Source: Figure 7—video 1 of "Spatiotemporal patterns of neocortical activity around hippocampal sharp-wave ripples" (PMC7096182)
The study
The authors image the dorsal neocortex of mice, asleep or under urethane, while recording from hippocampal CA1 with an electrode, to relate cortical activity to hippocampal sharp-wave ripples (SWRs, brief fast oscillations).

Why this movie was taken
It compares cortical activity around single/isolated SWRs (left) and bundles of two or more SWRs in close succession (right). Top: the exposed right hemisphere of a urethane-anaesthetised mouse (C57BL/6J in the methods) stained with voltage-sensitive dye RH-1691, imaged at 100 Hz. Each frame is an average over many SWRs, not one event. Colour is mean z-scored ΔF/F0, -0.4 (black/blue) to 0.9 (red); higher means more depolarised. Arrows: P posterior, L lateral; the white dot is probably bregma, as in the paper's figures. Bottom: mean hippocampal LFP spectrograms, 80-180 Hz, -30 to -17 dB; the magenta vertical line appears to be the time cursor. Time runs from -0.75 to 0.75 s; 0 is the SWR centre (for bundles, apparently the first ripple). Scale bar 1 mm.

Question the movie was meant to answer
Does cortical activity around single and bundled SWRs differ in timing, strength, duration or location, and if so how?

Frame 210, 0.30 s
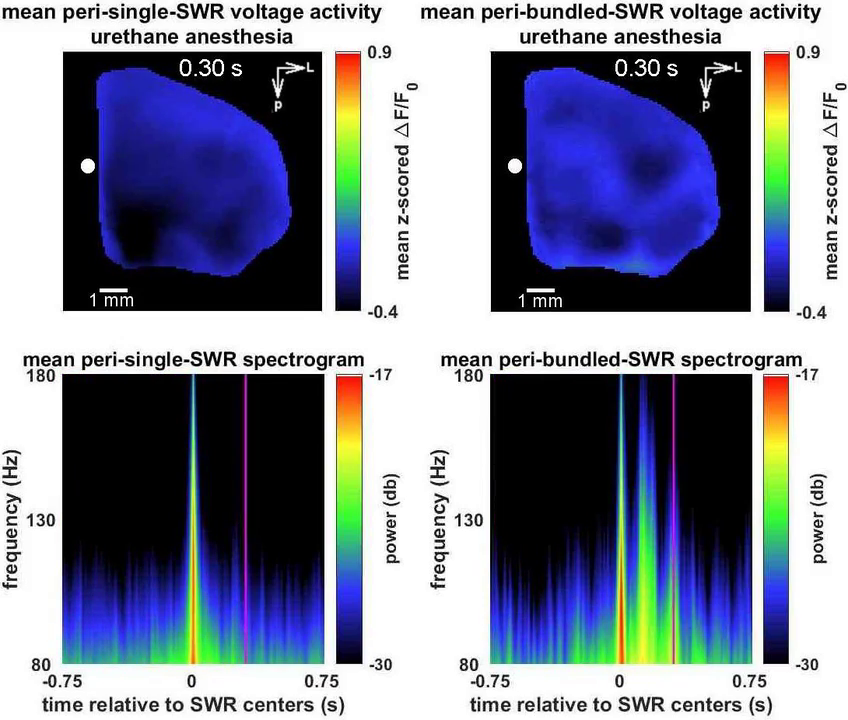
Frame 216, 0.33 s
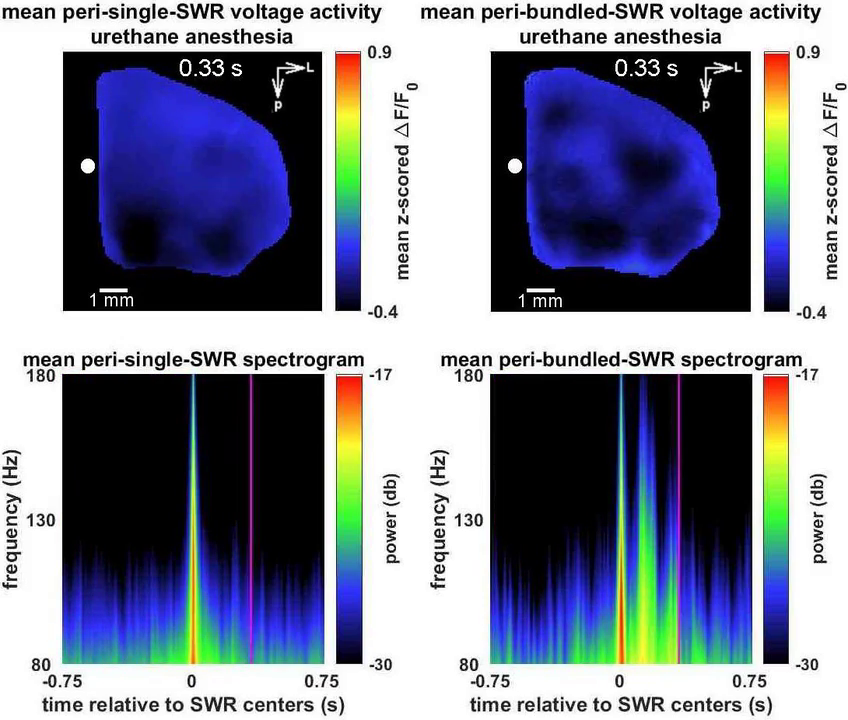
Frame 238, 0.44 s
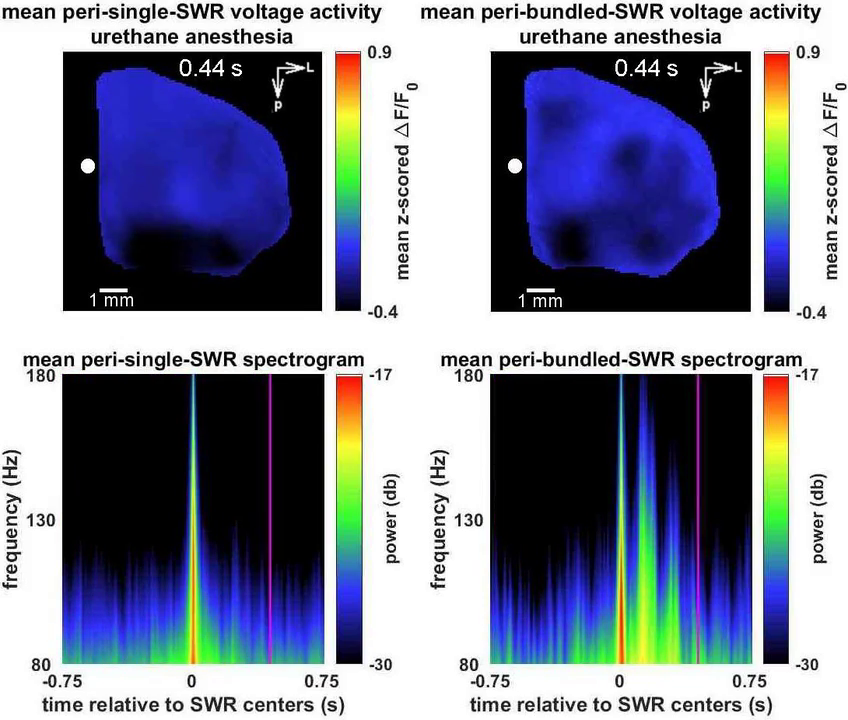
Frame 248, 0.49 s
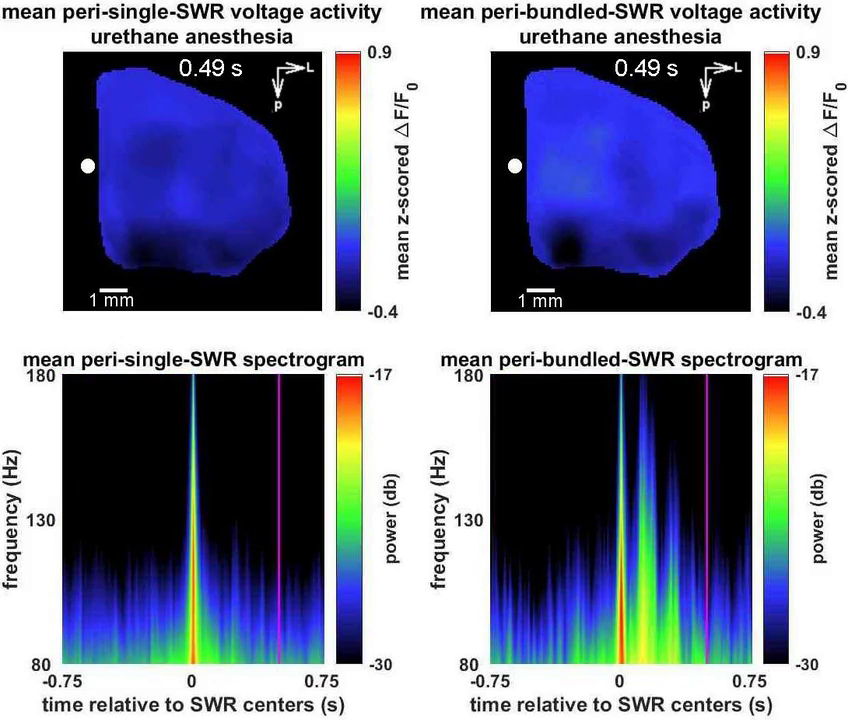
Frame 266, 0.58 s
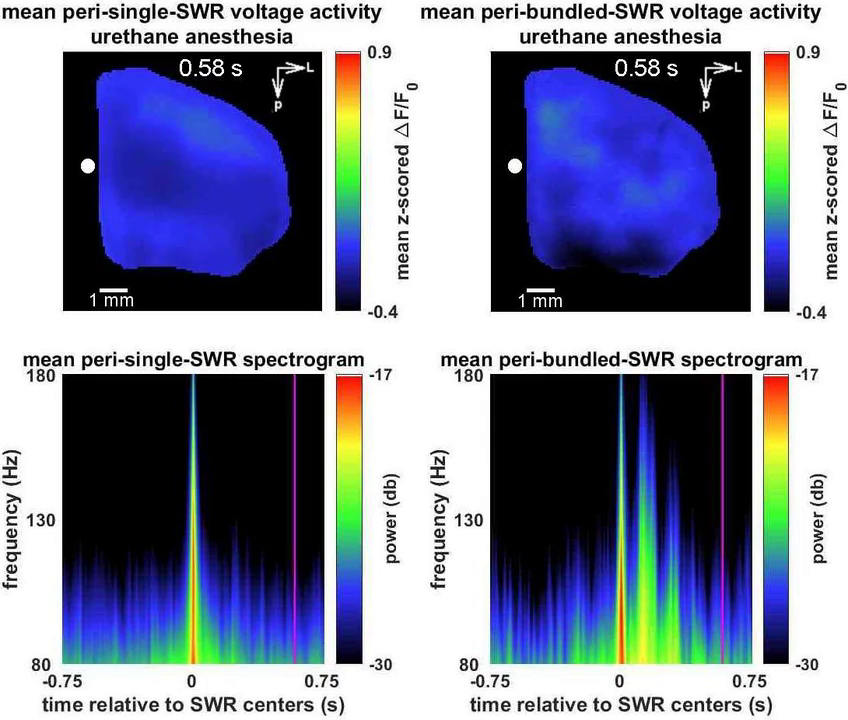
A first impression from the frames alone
After a bundle, posterior cortex shuts down in two stages: the gap between the active foci first, then the foci. Seen: near 0.28-0.33 s the first posterior low opens between the two places that were highest at -0.01 to 0.06 s. By about 0.36-0.45 s separate lows sit close to the two former foci, and the posteromedial low outlasts the others, still visible near 0.53 s. The strongest site thus loses its activity later but stays low longest. The notes describe one low that 'breaks up' and do not report this inversion of the activity map. Inference: weakly recruited tissue may lose network support first, while strongly driven tissue fails later through activity-dependent adaptation (potassium currents, synaptic depression). Alternatives are surround inhibition followed by adaptation, mixing of bundles of different length, or filter undershoot scaling with the earlier peak, which could explain the second stage but less easily the first.

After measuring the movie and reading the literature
Gap-first cortical shutdown: seen once, not established
In one averaged recording from one mouse, the cortex between two active spots goes quiet about 30 ms before the spots after grouped hippocampal ripples, but the order depends on how timing is measured, is reversed around single ripples, and has not been tested in individual ripple groups.

First, what is missing. The claim needs individual bundles, split by ripple number and without filtering, in several mice. The movies contain one bundle average from one mouse, so the mechanism is untested.

The first reader saw posterior cortex shut down in two stages after ripple bundles: first the gap between the two active foci, then the foci. The pictures are described correctly. A low opens at the gap from 0.27 s and reaches -0.31 at 0.30 s; separate lows lie near the former foci by 0.40-0.45 s, and the posteromedial one is still at -0.39 at 0.53 s. At all five fixed levels the gap crosses before both foci, by about 30 ms at -0.2.

The order is not robust. A taller signal reaches a fixed level later even if it starts falling sooner. Against its own peak, the posteromedial focus reaches half height first (0.185 s, against 0.202 s in the gap). By 0.19-0.23 s the posterior edge of the gap is as active as the posteromedial site. Across posterior pixels, amplitude and timing correlate positively at zero crossing (+0.30) but negatively at -0.2 (-0.24) and mid-transition (-0.71).

Controls are mixed. Around single ripples, and in the all-ripple average with the same window, the posteromedial focus goes down first. A lead of about 32 ms lies near the 75th percentile of same-shaped triplets in the bundle panel. In favour, the gap preceded both foci in 16 of 33 spontaneous transitions, where 11 would be expected from three equal sites; with 50 ms sampling this is weak support, and these events are not sorted by bundles.

The second stage is firmer as a description: sites with larger up states reach deeper lows in both panels (-0.54, -0.88). Adaptation or filter undershoot could contribute. Simulated filtering gives undershoot scaled to amplitude but no gap lead, and summed single-ripple responses put the gap before the posteromedial focus in 0 of 9 settings at -0.2.

The paper plots these frames in Fig. 7E without comment and measures lows only before ripples. The nearest paper I opened reports delayed retrosplenial hyperpolarisation around bundles in awake mice; a model has weakly connected regions starting down transitions.

I favour a nearly synchronous ending with residual patches and level-dependent timing (about 0.55). The bundle panel is patchier than the single one, but that this is sampling noise is inference. A retreat toward the posterior edge fits three averages but not the spontaneous activity. A real gap-first order remains possible (0.17).

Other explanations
1. Weakly recruited tissue loses support first, foci fail later by adaptation. Mechanism untested. For: fixed-level order, longer PM low, positive rho at zero crossing, spontaneous lean. Against: own-scale order, negative rho at -0.2 and mid-transition, and singles with the same foci give PM 0.162, gap 0.188, LAT 0.191 s at -0.2. About 0.15. 
2. Filter undershoot scaled by the peak. For: depth follows amplitude; in a simulation a doubled pulse doubles the undershoot (-0.17 to -0.34 at 0.5-6 Hz; -0.07 to -0.15 at the 0.1-6 Hz of the methods). Against: larger pulses of the same shape cross zero together and -0.1 no later, so no gap lead; simulated troughs at 0.25-0.36 s do not explain a low at 0.53 s. May add to depth. About 0.1 as main cause of stage two. 
3. Mixing bundles of two or more ripples (62% have two, across mice). Summed single responses gave gap-first over PM in 0 of 9 settings at -0.2 (8 PM first, 1 tie) and 1 of 9 at zero, by 10 ms. Unequal responses to later ripples remain possible. About 0.15. 
4. Retreat toward the posterior edge: the low opens in front of a posterior strip and moves medially and posteriorly (111,183 to 77,200). Posterior edge is last of the posterior sites in bundles (0.455), singles (0.285, at -0.2) and fig2-video1 (0.32, at -0.1), all the same window shape. Against: in singles at -0.3 the gap is later (0.344 against 0.325), and in spontaneous activity the edge leads the gap by about 10 ms. About 0.25, may coexist with the best explanation. 
5. Surround inhibition: not testable with these movies.

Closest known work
PMC9876570 (opened, passages): nearest. Awake mice; post-ripple hyperpolarisation strongest in agranular retrosplenial cortex and delayed around bundled ripples. Same: late retrosplenial low after bundles. Differs: awake; no gap-then-foci order in the passages read. Left as new would be only the within-posterior order, which is not established here. 
PMC7096182 (opened): same data; longer activation around bundles; no shutdown order found. 
PMC8790481 (opened, passages): whole-brain model with adaptation; regions with lower in-degree tend to start up-to-down transitions, fronts travel on average front to back. Same idea of weak-input tissue first; differs: model, whole-brain scale, no ripples. 
PMC3733618 (searched for termination words, no match). PMC5401891 and PMC6554409 (search abstracts only).

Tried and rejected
Tests the claim needs that could not be run: single bundle events, bundles split by ripple number and aligned to the last ripple, unfiltered traces, other mice with bundles separated, bundle counts. None is in the movies. 
Run: fixed-level and own-scale timing, pixelwise correlations and single-panel control; other averages (31); 35 spontaneous transitions, of which 33 had all three crossings, interpolated from 50 ms samples and so weak for a 30 ms lead (37): foci minus gap mean 9.9 ms, SD 72, gap first in 22 of 34; PM minus gap mean 23, SEM 20; LAT minus gap mean -1, SEM 9; superposition (37); filter simulation (27); same-panel triplets (37); SVD of the decoded panel (first component 87% bundles, 94% singles), which does not separate noise from structure. 
Corrected on re-check: my first draft called 16 of 33 chance-like and left out positive correlations; both are now reported. The label 'artefact' is the likeliest category (sampling patches and level choice), not a demonstrated one.

